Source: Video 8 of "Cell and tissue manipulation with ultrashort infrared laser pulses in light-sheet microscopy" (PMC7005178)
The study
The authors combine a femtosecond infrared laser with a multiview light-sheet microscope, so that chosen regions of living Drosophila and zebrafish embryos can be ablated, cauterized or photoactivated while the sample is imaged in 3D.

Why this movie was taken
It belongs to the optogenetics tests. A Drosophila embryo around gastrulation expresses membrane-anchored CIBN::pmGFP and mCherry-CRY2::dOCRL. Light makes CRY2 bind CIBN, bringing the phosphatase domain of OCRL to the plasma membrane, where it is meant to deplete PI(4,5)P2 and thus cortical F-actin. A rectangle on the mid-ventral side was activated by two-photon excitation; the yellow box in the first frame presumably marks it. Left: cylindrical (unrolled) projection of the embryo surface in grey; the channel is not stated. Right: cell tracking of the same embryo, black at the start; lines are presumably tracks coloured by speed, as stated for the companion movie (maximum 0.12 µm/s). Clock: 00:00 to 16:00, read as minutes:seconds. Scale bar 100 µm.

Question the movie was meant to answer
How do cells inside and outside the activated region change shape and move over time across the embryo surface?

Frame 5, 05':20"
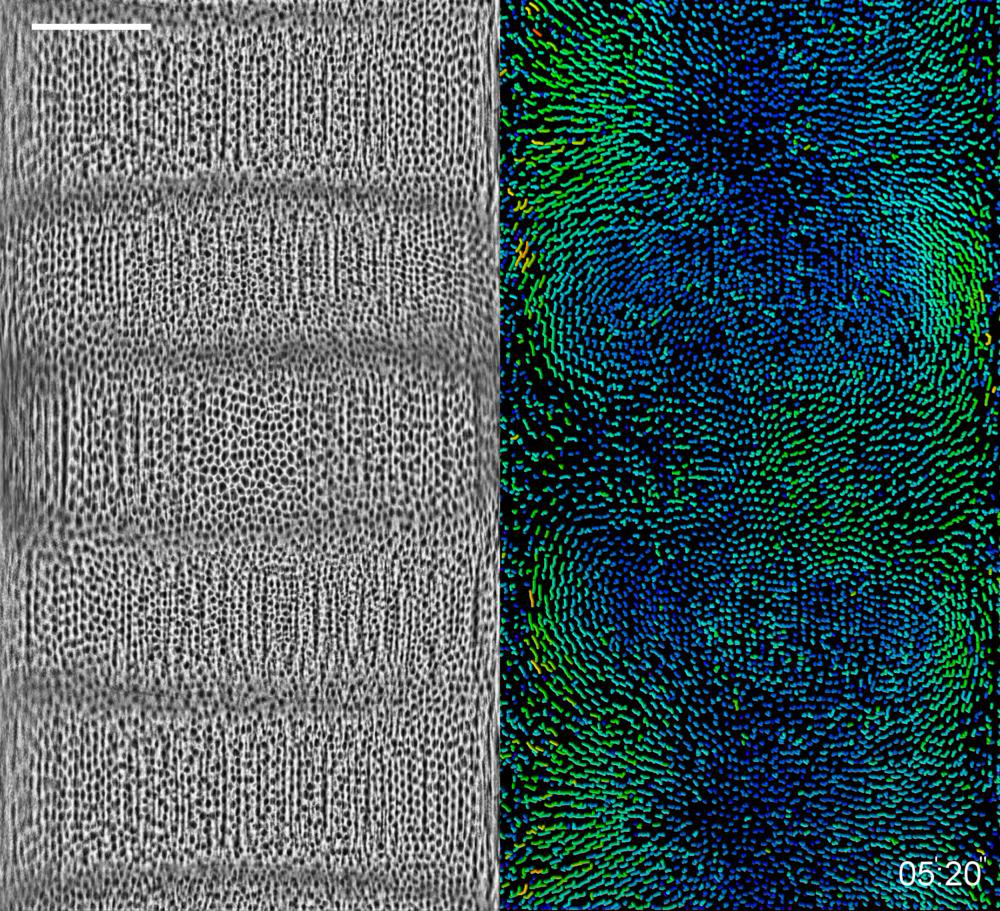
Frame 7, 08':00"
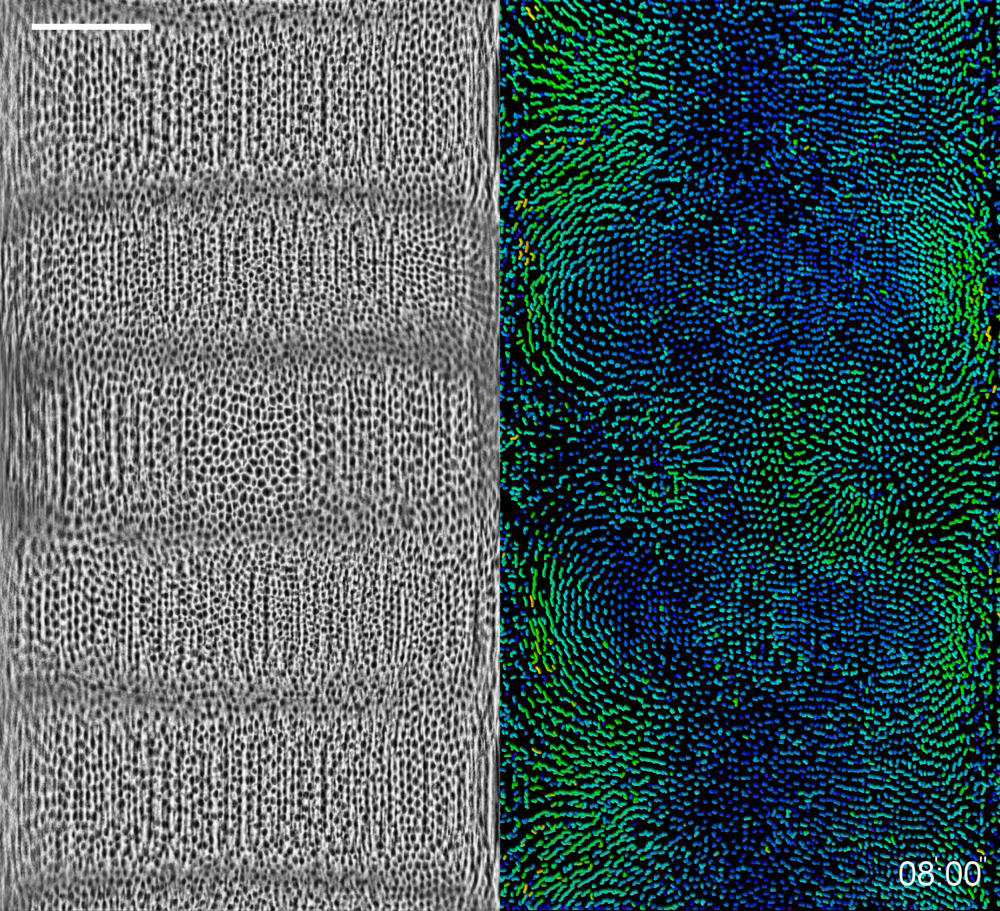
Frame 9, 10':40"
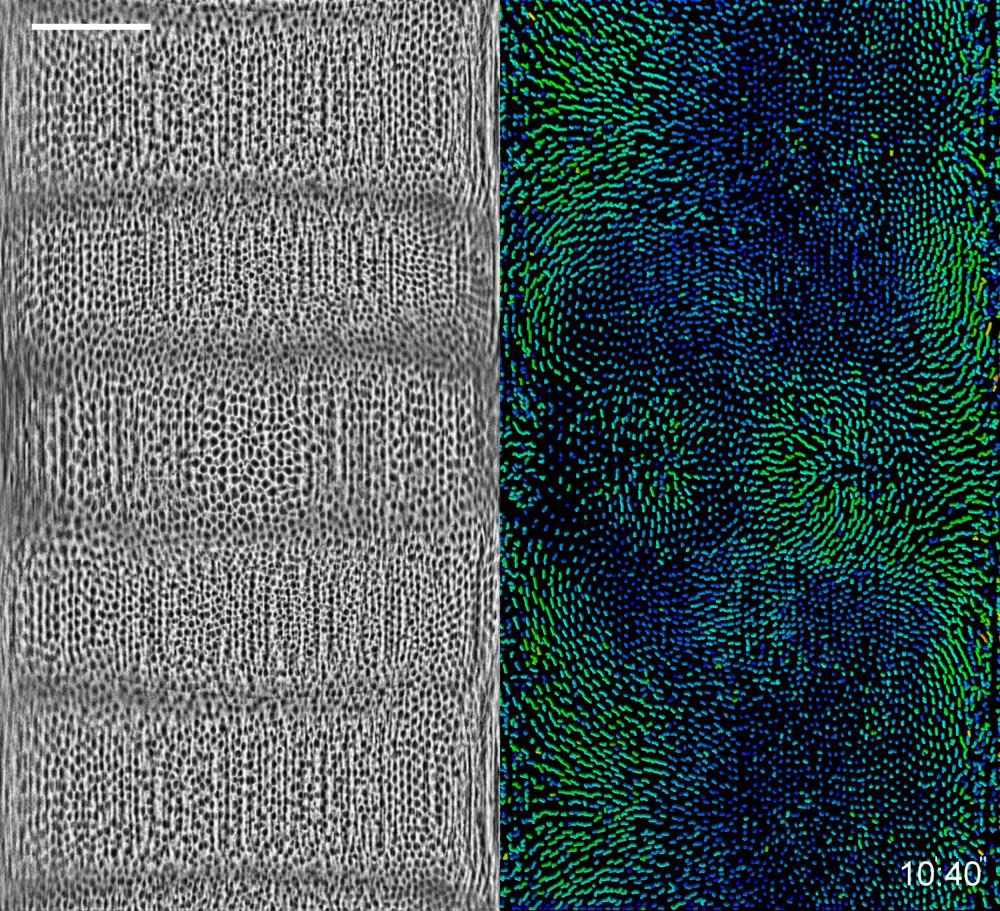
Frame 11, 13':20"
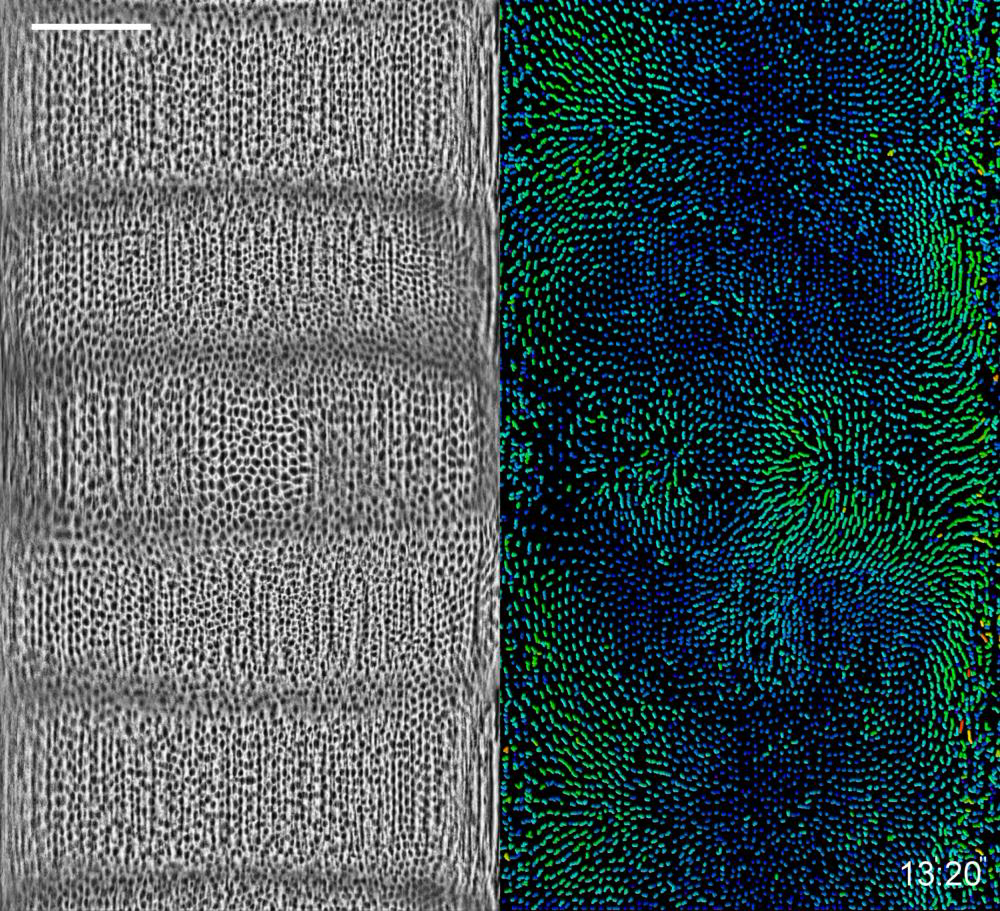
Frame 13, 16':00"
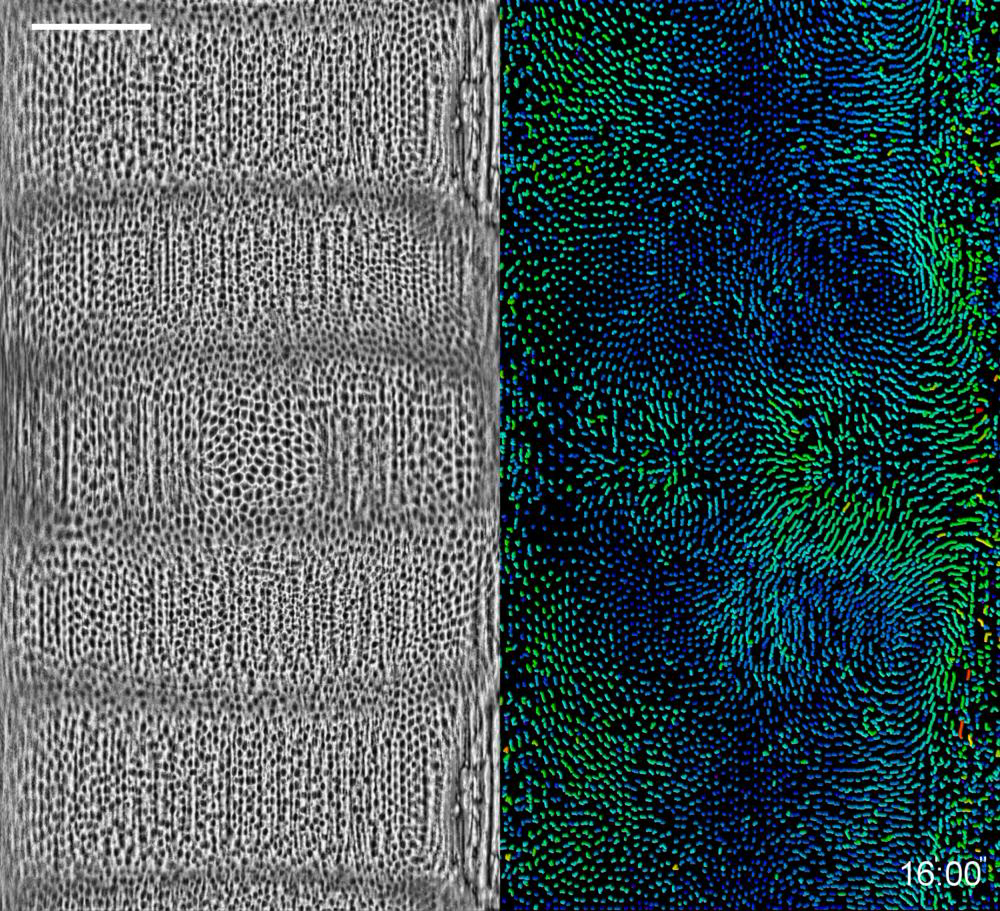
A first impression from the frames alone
Two separate convergence centres replace one continuous ventral line, and the posterior one leads. Seen: from about 05'20" to 08'00" tracks and outlines begin to close on two midline sites flanking the patch. The posterior site is stronger at 10'40", and the two are nearly matched by 13'20". Known: wild-type mesoderm contracts along a long midline and passes tension along the head–tail axis; earlier work with this optogenetic pair reports neighbours hyper-constricting. Inference: the soft patch probably splits the contractile band into two pieces that each pull toward their own centre. The lag of the anterior piece could reflect off-centre placement of the patch, unequal lengths of remaining mesoderm, or an intrinsic posterior lead.

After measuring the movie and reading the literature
A light-silenced patch splits the fly's belly furrow
In one fly embryo, tissue in front of and behind a central patch kept from contracting by light gathers in two zones instead of one line, as the paper's own figure and a 2015 study already show; the rear zone starts slightly earlier or at the same time and usually gathers faster.

First, what could not be tested: there is one silenced embryo, with no infrared-only or CRY2-free sibling and no shifted box. The cause of the split and of its asymmetry is therefore inferred.

During fly gastrulation the future mesoderm contracts along one long ventral line. Here a block in the middle of that line was meant to lose contractility through light-driven recruitment of a phosphatase. The reader proposed that the line splits into two convergence centres and that the posterior one leads.

The split is seen. I measured tissue velocity and its divergence. Both flanks converge beyond the noise limit in 8 of 12 intervals, and in all 8 the patch between them does not converge. By the end, material regions have shrunk to 0.74 (anterior) and 0.67 (posterior), with the patch at 1.10. The method keeps a synthetic line sink whole. Movie 7, a non-unrolled view of the same embryo, agrees in 9 of 9 converging intervals.

The controls are imperfect. In unsilenced Movie 4 the middle was weaker than both flanks in only 2 of 16 intervals. Movie 9 speaks partly against a clean contrast: its middle was weaker in 5 of 10 and not converging in 1. Summed over time, its middle still converged almost as much as its flanks, unlike the silenced patch, which expanded.

The posterior is faster in 6 of 8 converging intervals, and in 8 of 9 in Movie 7. Region averages put it one 80 s interval ahead, while the peaks start together, so any head start is at the sampling limit. The anterior draws level at 12:00-14:40, then the posterior is faster again. An unsilenced embryo, Movie 4, also has a faster posterior half early on, whereas Movie 9 does not. The asymmetry may therefore have nothing to do with the patch.

The two halves do not simply pull to their own centres. Convergence maxima move toward the patch; material strips confirm this at the posterior but not clearly at the anterior.

The main finding is already in print. The source paper says anterior and posterior cells constricted and formed a furrow while activated cells did not, and Fig 5c shows two separate zones. Supplementary Figure 1 is unrelated. PMC4683098 had reported stretched patch cells, hyper-constricted neighbours and two small furrows beside a small silenced patch. What remains is a flow map over time from one embryo, with a posterior rate advantage of unknown cause.

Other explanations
(1) Projection or tracking artefact makes two sinks: 3 %. Against: non-unrolled Movie 7 view (9 of 9 intervals), Fig 5c, synthetic line does not split. For: depth of the shell may alter amplitudes.
(2) Two sinks are normal: 5 %. Against: Movie 4 (2 of 16). For: Movie 9 middle weaker in 5 of 10 intervals, non-converging in 1. Controls differ in genotype; Movie 4 is laterally cauterized and starts after furrow onset; Movie 9 correlation falls to 0.71.
(3) Infrared heating rather than the phosphatase: 4 %. For: no infrared-only control. Against: CRY2 recruited to the cortex and cells intact; PMC4683098 attributes the block to light-driven recruitment.
(4) Intrinsic posterior lead (for the asymmetry): 35 %. For: unsilenced Movie 4 has the posterior faster in 10 of 16 intervals (each of the first six) and 7 of 9 in its deep shell. Against: Movie 9, 4 of 10; PMC9187723 describes constriction as uniform along the axis; Movie 4 reverses in its last intervals.
(5) Off-centre patch or unequal flanks: 15 %. Against: box centre x 250 is the map centre. For: the ends of the mesoderm are unmarked.
(6) Depth, out-of-plane motion, posterior flow or individual variation: 50 %, untested.

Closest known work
PMC4683098 (nearest; opened, passages read): same CRY2-OCRL/CIBN tool and two-photon patch in the mid ventral furrow. Full power: patch cells stretch head-tail and outside cells hyper-constrict; about 25 silenced cells: two small furrows form either side; about 50: neighbours hyper-constrict with at most a shallow indentation. It says contractility machinery is not polarized along the axis. Left over here: a time-resolved flow map, a posterior rate advantage and the shift of the maxima, all in one embryo.
PMC8284804 (opened, passages): reanalyses those embryos; constricted cells border and wrap around the silenced zone. Differs: constricted-cell patterns and a model, no front-back timing found.
PMC9187723 (opened, passages): normal furrow deepest at mid-length, spreading to the poles. Differs: no silenced patch.
PMC4846315, PMC8896829, PMC7717907: search openings only, not opened.

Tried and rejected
Rejected on recheck: my earlier statement that both sides start together (true of peaks only) and that controls show no posterior lead (Movie 4 does). The earlier claim that both controls are simply continuous was narrowed, because Movie 9 is uneven. A first velocity script ran out of time and was cropped. Signed velocity from the coloured tracks was not attempted; they were viewed only. Artefact from the hazy seams: rejected, sinks lie between seams and recur in Movie 7. Off-centre box: not favoured. Literature searches found nothing closer than the 2015 work.

